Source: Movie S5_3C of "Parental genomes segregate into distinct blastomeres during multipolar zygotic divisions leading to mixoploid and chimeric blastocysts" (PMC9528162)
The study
The authors use cow embryos made by in vitro fertilisation to study how the maternal and paternal genomes are distributed to the daughter cells (blastomeres) at the first embryonic division. They combine single-cell genotyping of blastomeres with live imaging of zygotes.

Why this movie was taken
It is one of several live recordings of single zygotes made to watch the spindle, the chromosomes and cell cleavage directly. This zygote has two pronuclei. It was injected with mRNA at the pronuclear stage; no other treatment is stated. H2B-mCherry (magenta) marks chromatin and EGFP-MAP4 (green) marks microtubules, as labelled in the frames. It is a single merged view from a spinning disk confocal microscope, from stacks about 100 µm deep with steps of about 1 µm. Stacks were taken every 10 min, for up to 12 h in total. The first and last frames show no clock or scale bar. Some frames are repeated, and the view appears to be a tilted 3D rendering.

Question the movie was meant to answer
How do the microtubules and chromosomes behave during the first division, and what does each resulting cell contain?

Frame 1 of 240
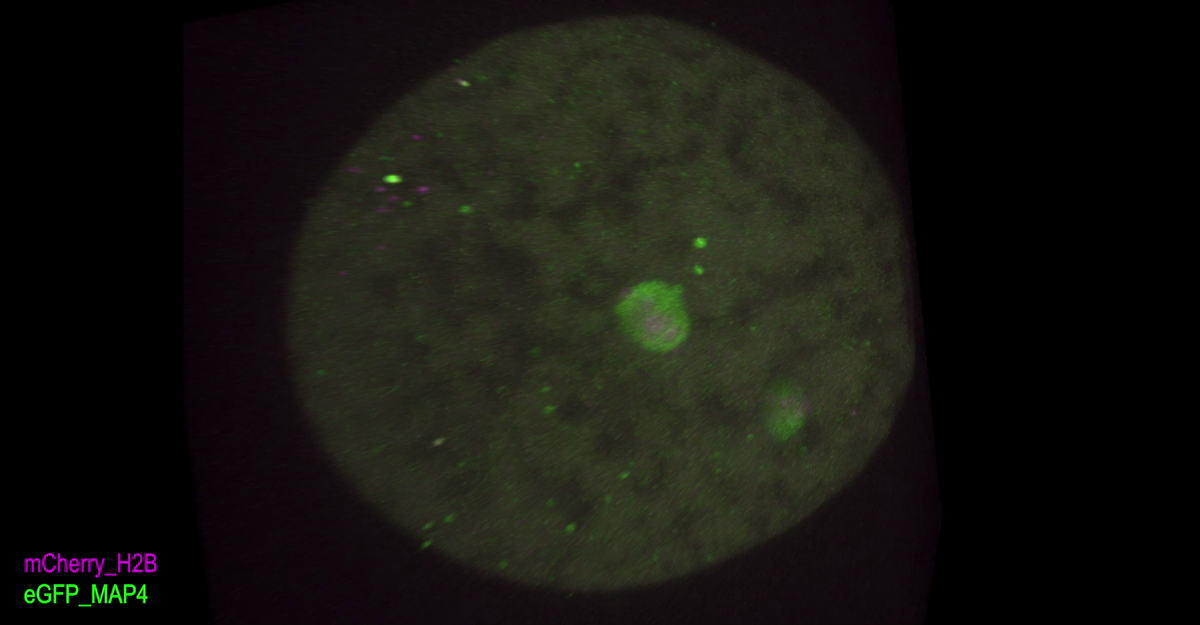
This is a one-cell cow embryo that holds the maternal and paternal genomes in two separate pronuclei. Normally, from other work, the pronuclei move together before their envelopes break down. In bovine zygotes each genome then assembles its own microtubule array, and the two arrays usually fuse into one bipolar spindle unless the pronuclei lie too far apart (PMC8563290). Anaphase and cleavage should give each blastomere one copy of both genomes. If the two sets fail to share one spindle, whole parental genomes can go to the wrong cell, and this recording lets that be watched directly.

The zygote is still a single undivided cell, and its two genomes are about a quarter of a cell diameter apart. Two compact bodies rich in MAP4, one near the middle and a fainter one closer to the cortex, each enclose weak patches of H2B. They probably mark the two pronuclei, or their chromatin just after envelope breakdown with microtubules gathering around each set. One frame cannot separate these, because MAP4 reporter could also accumulate inside intact nuclei, and the fainter body may simply lie at a different depth. No shared bipolar spindle is visible. Small MAP4 foci are scattered through the cytoplasm, two of them beside the central body; these could be microtubule-organising sites or reporter aggregates. A few small H2B spots lie near the far cortex, one coinciding with MAP4. As they are present before any chromosome segregation, they cannot be chromosomes lost in this division.

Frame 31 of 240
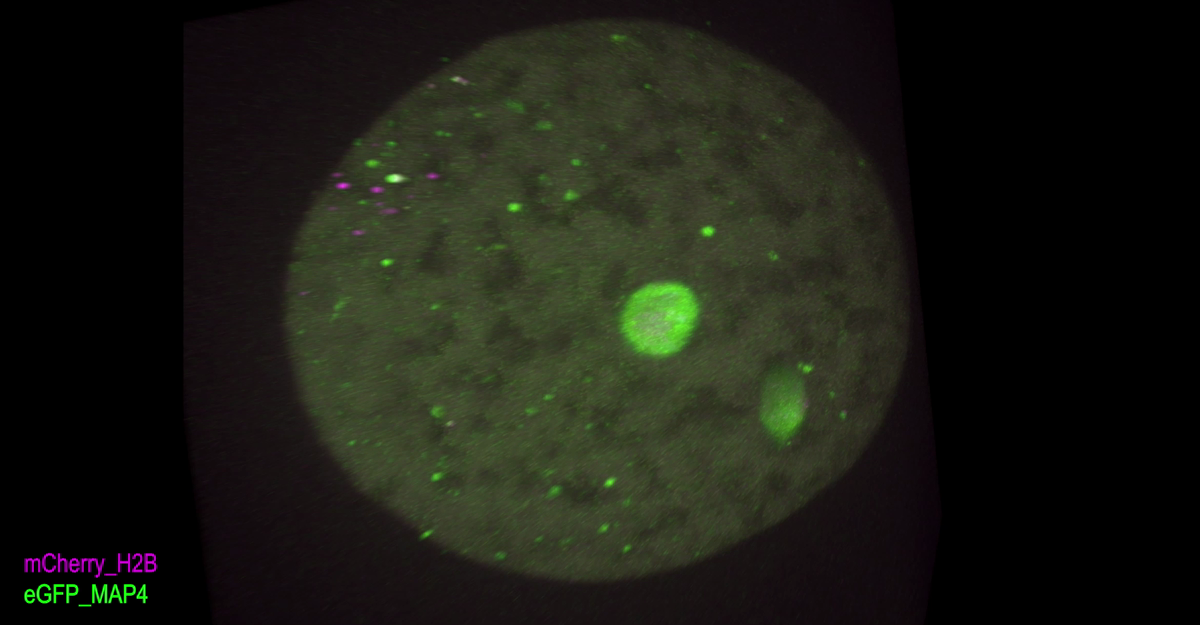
The zygote is still in interphase, probably G2, with two intact pronuclei that keep taking up reporter. MAP4 signal rises gradually in both, and the central one becomes a smooth, sharply bounded sphere about a quarter larger in area, while the one nearer the cortex also brightens and enlarges. Uniform filling inside a round outline fits an envelope that still holds its contents, which weakens my earlier alternative of microtubules gathered around chromatin after breakdown. The cytoplasm brightens only at first and then levels off while the pronuclei keep climbing. Continued import and retention in the nuclei therefore probably drives the later rise, with translation of the injected mRNA supplying reporter.

H2B in the central pronucleus is uneven, with its brightest clumps gathered toward one side, and in the cortical one it is finely granular, but no individual chromosomes are resolved. The pronuclei have not closed the gap between them, so the parental genomes remain separate. The MAP4 foci shift and become more numerous, and one persists near the central pronucleus, but none grows a visible aster, so aggregates remain as likely as organising centres.

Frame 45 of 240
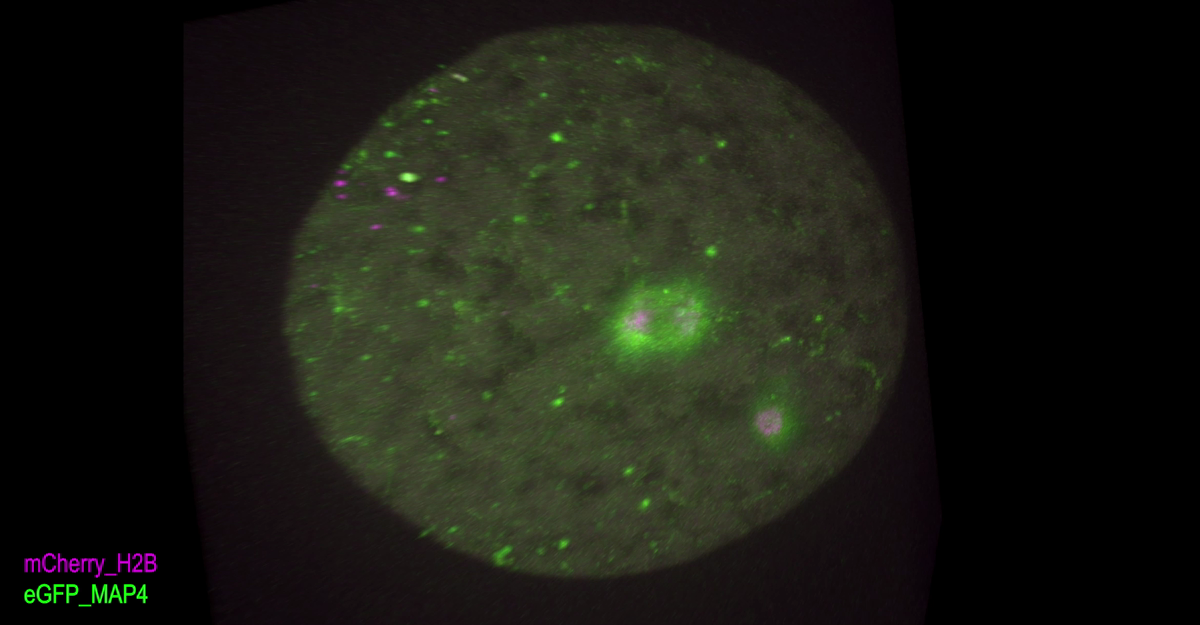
The zygote has entered mitosis, and its separated genomes are organising microtubules independently. First, H2B begins to resolve into patches and MAP4 drops inside both pronuclei, while short fibres and small star-like arrays appear in the outer cytoplasm. The smooth nuclear outlines then give way to fuzzy MAP4 halos, so both envelopes have probably broken down, releasing soluble reporter and letting microtubules assemble around the chromatin. The transient arrays make real microtubule nucleation more likely for some of the earlier foci, although other foci may still be aggregates.

The central array holds two H2B clusters on opposite sides, with the densest MAP4 beside one. They could be chromosomes of one pronucleus that condensed in two groups, or two chromatin sets that had overlapped in depth. The set nearer the cortex has condensed into one compact mass with a weaker halo. No microtubule bridge is visible between the two sites, and neither array is clearly bipolar, so a shared spindle has not formed.

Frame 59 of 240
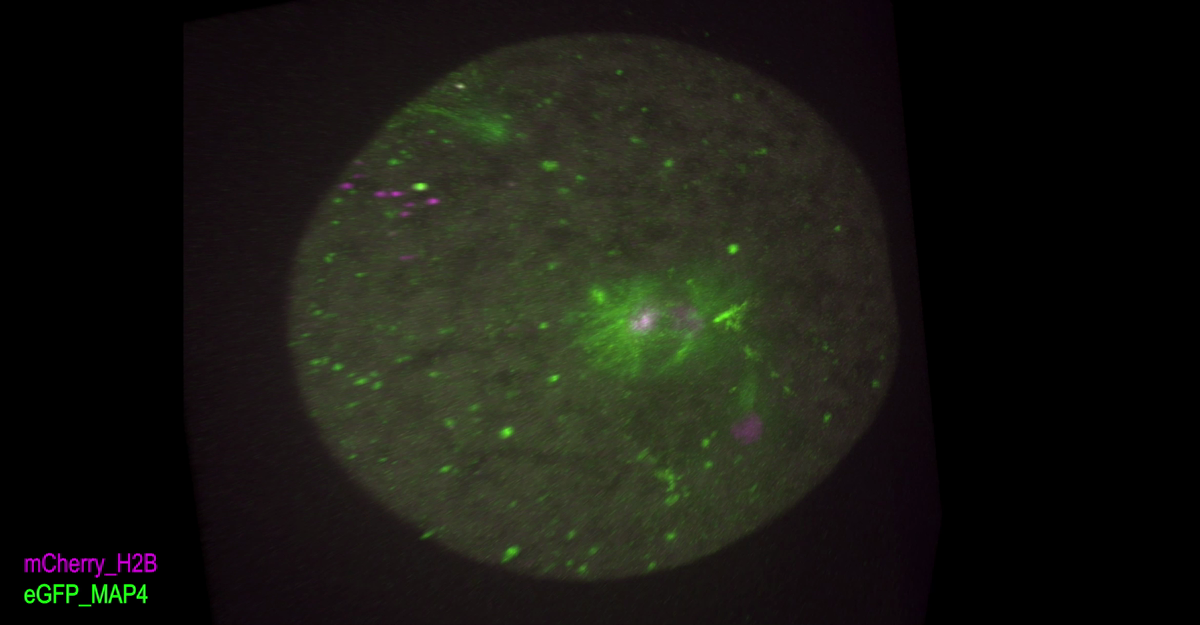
The zygote is reorganising its microtubules around each genome, still without a shared spindle. Around the central chromatin, the compact MAP4 halo opens into long fibres radiating into the cytoplasm, first from the brighter H2B cluster, then all round, with a dense bundle beyond the dimmer cluster. The two clusters do not move apart, so I see no anaphase segregation here. The spreading fibres could mean unfocused spindle assembly or the aster growth that, in other zygotes, follows falling Cdk1 activity.

The cortical set first draws its halo into a spindle-like shape, then keeps only a faint microtubule band on the side facing the central array. This could be failed bipolarity or the start of a link, but no continuous bridge is visible, and depth may account for some dimming.

A separate aster appears near the far cortex with no clear H2B at its centre, then elongates into a bundle. Microtubules are therefore probably also nucleating away from chromosomes, perhaps from a stray centrosome or acentrosomal site.

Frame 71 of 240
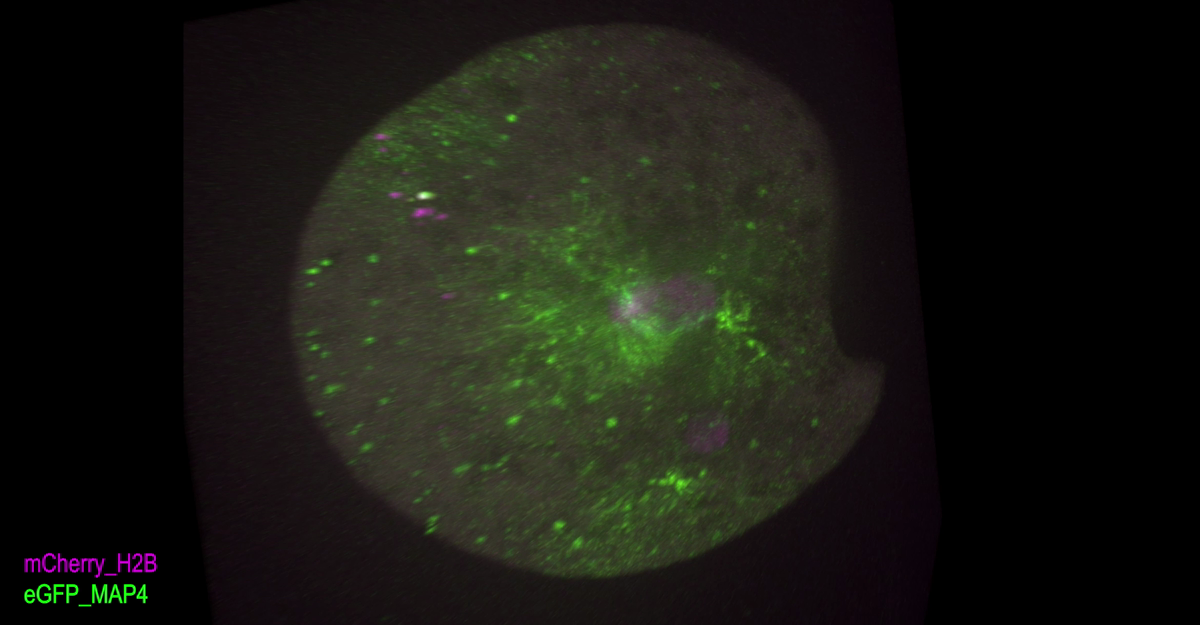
The zygote is leaving mitosis and starting cytokinesis, although no clear anaphase separation has been visible. A one-sided notch appears abruptly in the cortex beside the chromatin, probably within one 10-min step, and persists. It faces the gap between the central chromatin and the cortical set, so a furrow continuing inward could put them in different blastomeres, but its path is still open.

All H2B masses become larger and paler as chromatin decondenses. The central pair expands until they meet or overlap in this view, with the inner part densest. The cortical set becomes a rounder, MAP4-poor body without visibly splitting, so nuclei are probably re-forming around each group.

Central microtubules extend far into the cytoplasm, then look more broken up, while further arrays spread near the cortex, one close to the cortical set. This favours my earlier aster-growth reading, probably driven by falling Cdk1 activity, and these asters may help position the furrow. The faint band beside the cortical set is lost, so it gives no support for a lasting link.

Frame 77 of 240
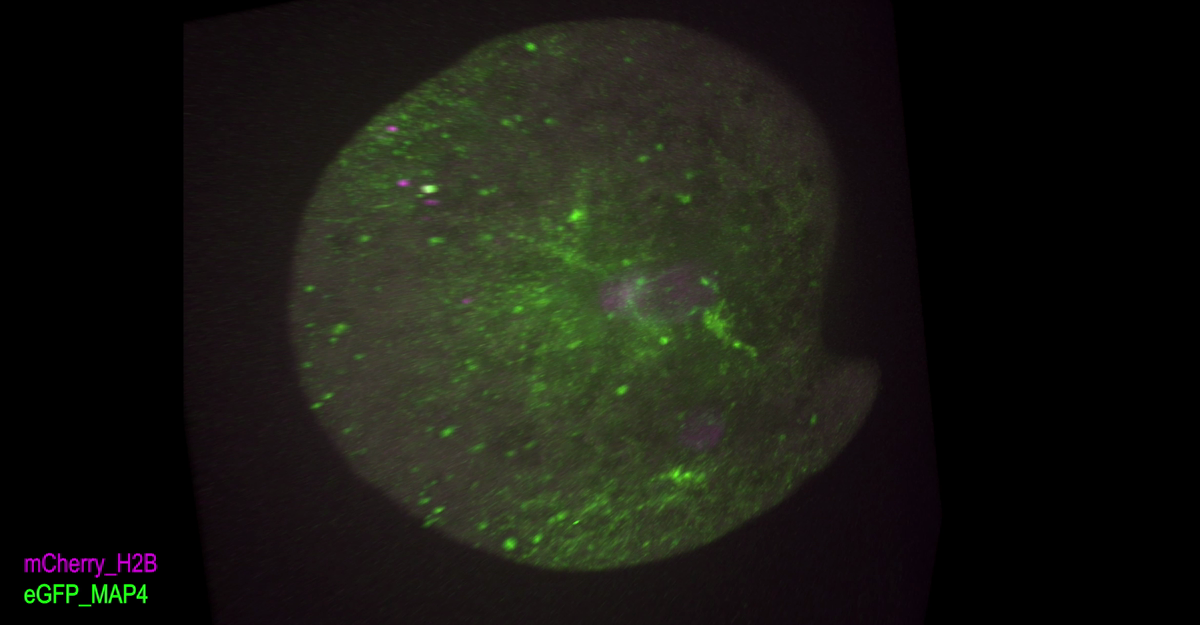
The zygote continues to exit mitosis, loosening the dense base of its central microtubule array in about one 10-min step while the furrow barely advances. The dense MAP4 fan next to the inner central H2B mass thins and breaks into short pieces, while its outer fibres still radiate into the cytoplasm at about their earlier strength, so the array is spreading rather than being dismantled. The remaining signal close to the chromatin lies mostly where the two central masses meet, so they now look like two adjoining nuclei rather than one fused body, although overlap in depth could also give this. All three H2B bodies stay pale and rounded, consistent with nuclear re-formation.

The microtubule cluster beside the outer central nucleus draws into a narrow bundle pointing into the gap toward the cortical set. Fine fibres also become visible under the cortex near the notch, and the array beyond the cortical set spreads. Microtubules are probably being redistributed from the chromatin to the periphery, where they could guide the furrow. The cortical set has still neither split nor gained a bridge, so separate inheritance remains possible but undecided.

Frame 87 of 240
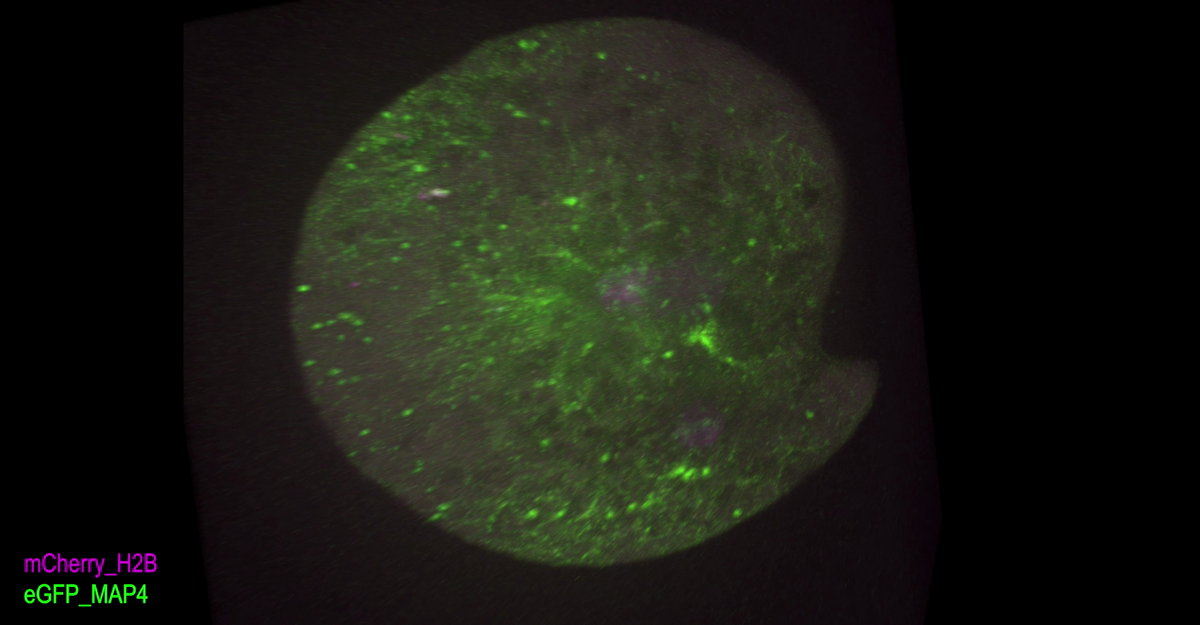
The zygote is moving into an interphase-like microtubule state while its furrow stalls, and the change comes in essentially one 10-min step. Fine MAP4 fibres now form a looser network through the cytoplasm between the central nuclei and the notch, as expected if Cdk1 activity stays low and microtubules grow long again. The fan beyond the inner central nucleus still radiates outward.

The MAP4 bundle leaves the edge of the outer central nucleus and gathers into a star-like focus in the gap, its thin tail pointing toward the notch. It could be a centrosome-like organiser or a midzone-type remnant guiding the furrow; no marker here distinguishes them.

H2B in the outer central nucleus fades almost to background, probably through further decondensation or a shift in depth, while the inner one stays visible. The cortical nucleus remains single and separate, so its destination is still undecided.

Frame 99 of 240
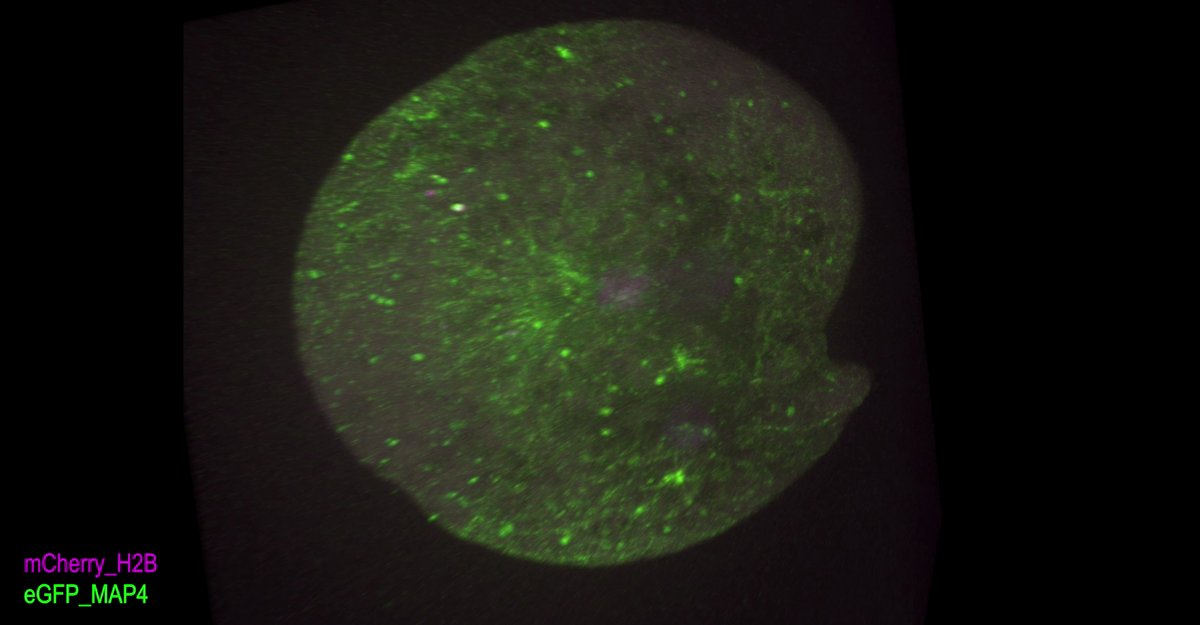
The zygote's cortex is now contracting in more than one place, while its nuclei stay put in an interphase-like cytoplasm. The original notch does not cut further inward, although the cortex beside it bulges. In the latest 10-min step, two shallow dents appear on the far side of the cell, flanking the region the central MAP4 fan points into. They could be new furrows, perhaps placed where arrays from separate organisers meet, which would favour cleavage into more than two cells; transient cortical ruffling is also possible.

The fan beside the inner central nucleus briefly sharpens into thick bundles, then loosens into finer fibres. The focus in the gap loses its tail toward the notch and becomes a compact star, weakening the midzone-remnant reading. The spots beyond the cortical nucleus gather into a similar star, so several organisers probably persist without a common axis. H2B in the cortical nucleus fades, through decondensation or depth, but that nucleus remains separate.

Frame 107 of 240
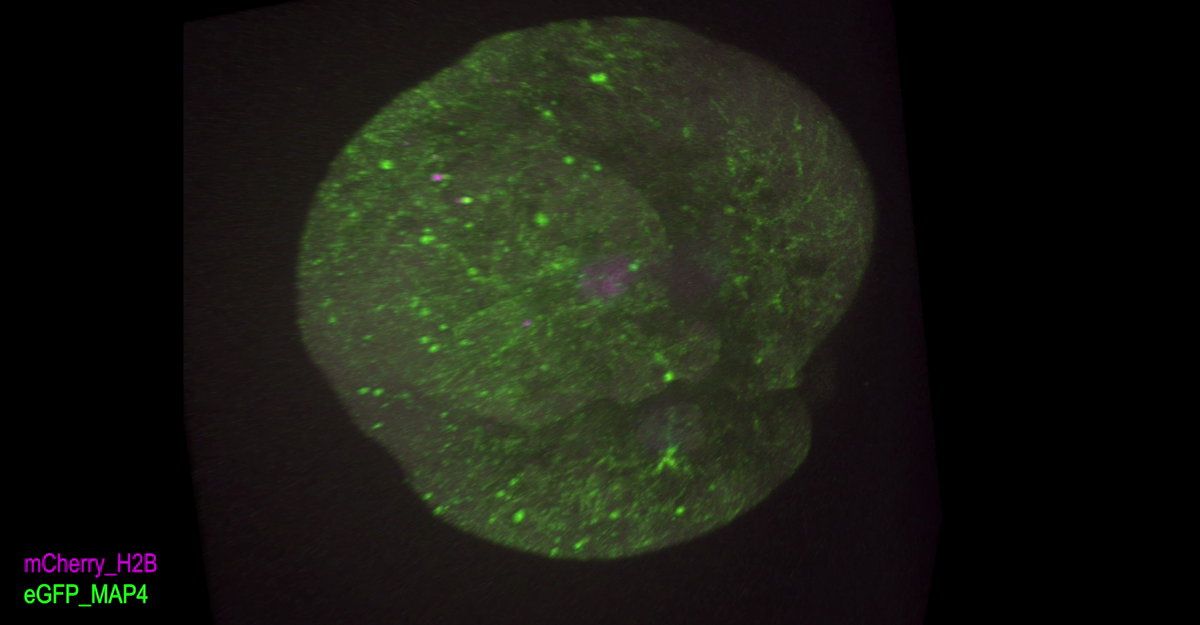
The zygote's cortex is now ingressing along several fronts, and it appears to be cleaving into about three cells at once. Faint curved borders appear in one 10-min step and sharpen in the next. One arcs around the inner central nucleus and its cytoplasm. Another runs from the notch toward the lower of the far-side dents, cutting off the cortical nucleus with its star. The persistent dents now look more like furrows than ruffles, though the tilted view cannot show whether abscission is complete.

The cortical nucleus therefore probably enters its own blastomere without having visibly split. The outer central nucleus, very faint, lies in the dark band outside the arc, perhaps going to the third cell.

The central fan disperses into finer fibres, while the star beside the cortical nucleus persists. Separate organisers probably placed furrows between their arrays. A tiny H2B spot near the inner central nucleus could be a chromosome fragment or micronucleus, or an aggregate.

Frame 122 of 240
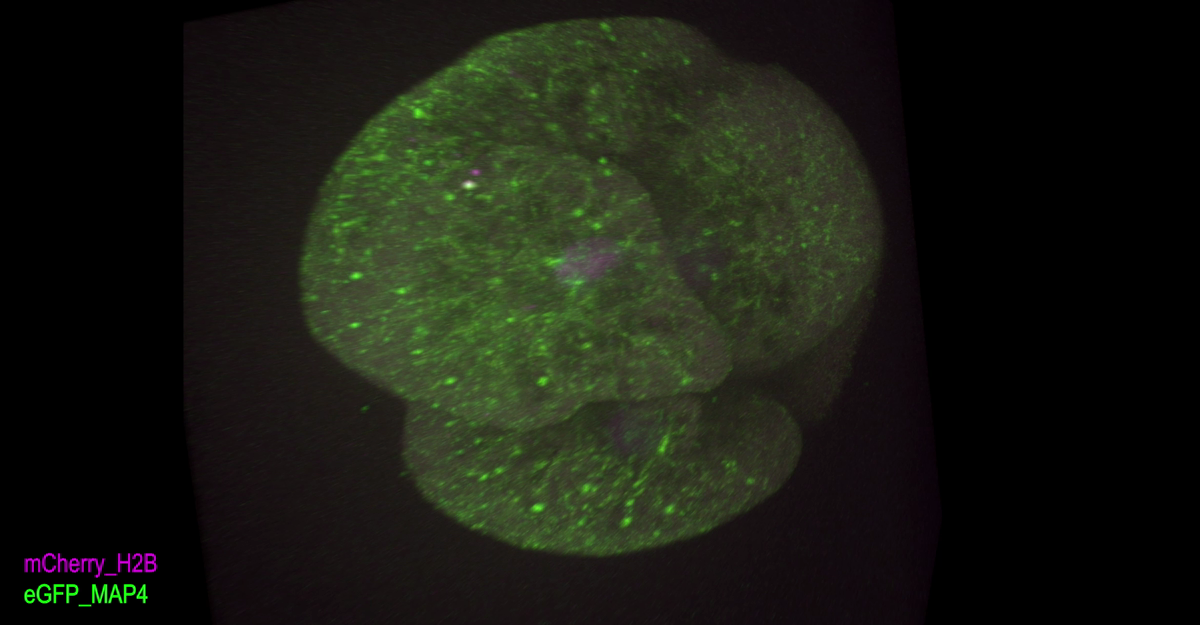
The embryo is completing a three-way cleavage, with its H2B-marked nuclei spread among the new compartments. The cleft from the lower far-side dent deepens over two 10-min steps until the cell with the cortical nucleus bulges out as a separate lobe. A new indentation then sharpens between the large blastomere and the third cell, which rounds up. The outer central nucleus, still very faint, lies at the inner edge of that third cell, supporting my earlier guess. The inner nucleus appears within the outline of the large blastomere, but this view looks through overlapping cells, so it could equally lie in another cell above or beneath it. Because no anaphase was visible, whole genomes or unequal chromosome sets were probably partitioned, but H2B cannot show parental origin.

The star beside the cortical nucleus stretches into straight fibres aimed at the cortex, while short MAP4 fibres gather at the inner nucleus, so microtubules are probably reorganising within each new cell. Small H2B spots persist in the large blastomere, one overlapping MAP4; similar spots lay on this side before mitosis, so aggregates are likelier than lost chromosomes. A pale, out-of-focus body behind the third cell appears where the lip of the old notch withdrew, so it is probably a deeper part of a neighbouring cell or a fragment.

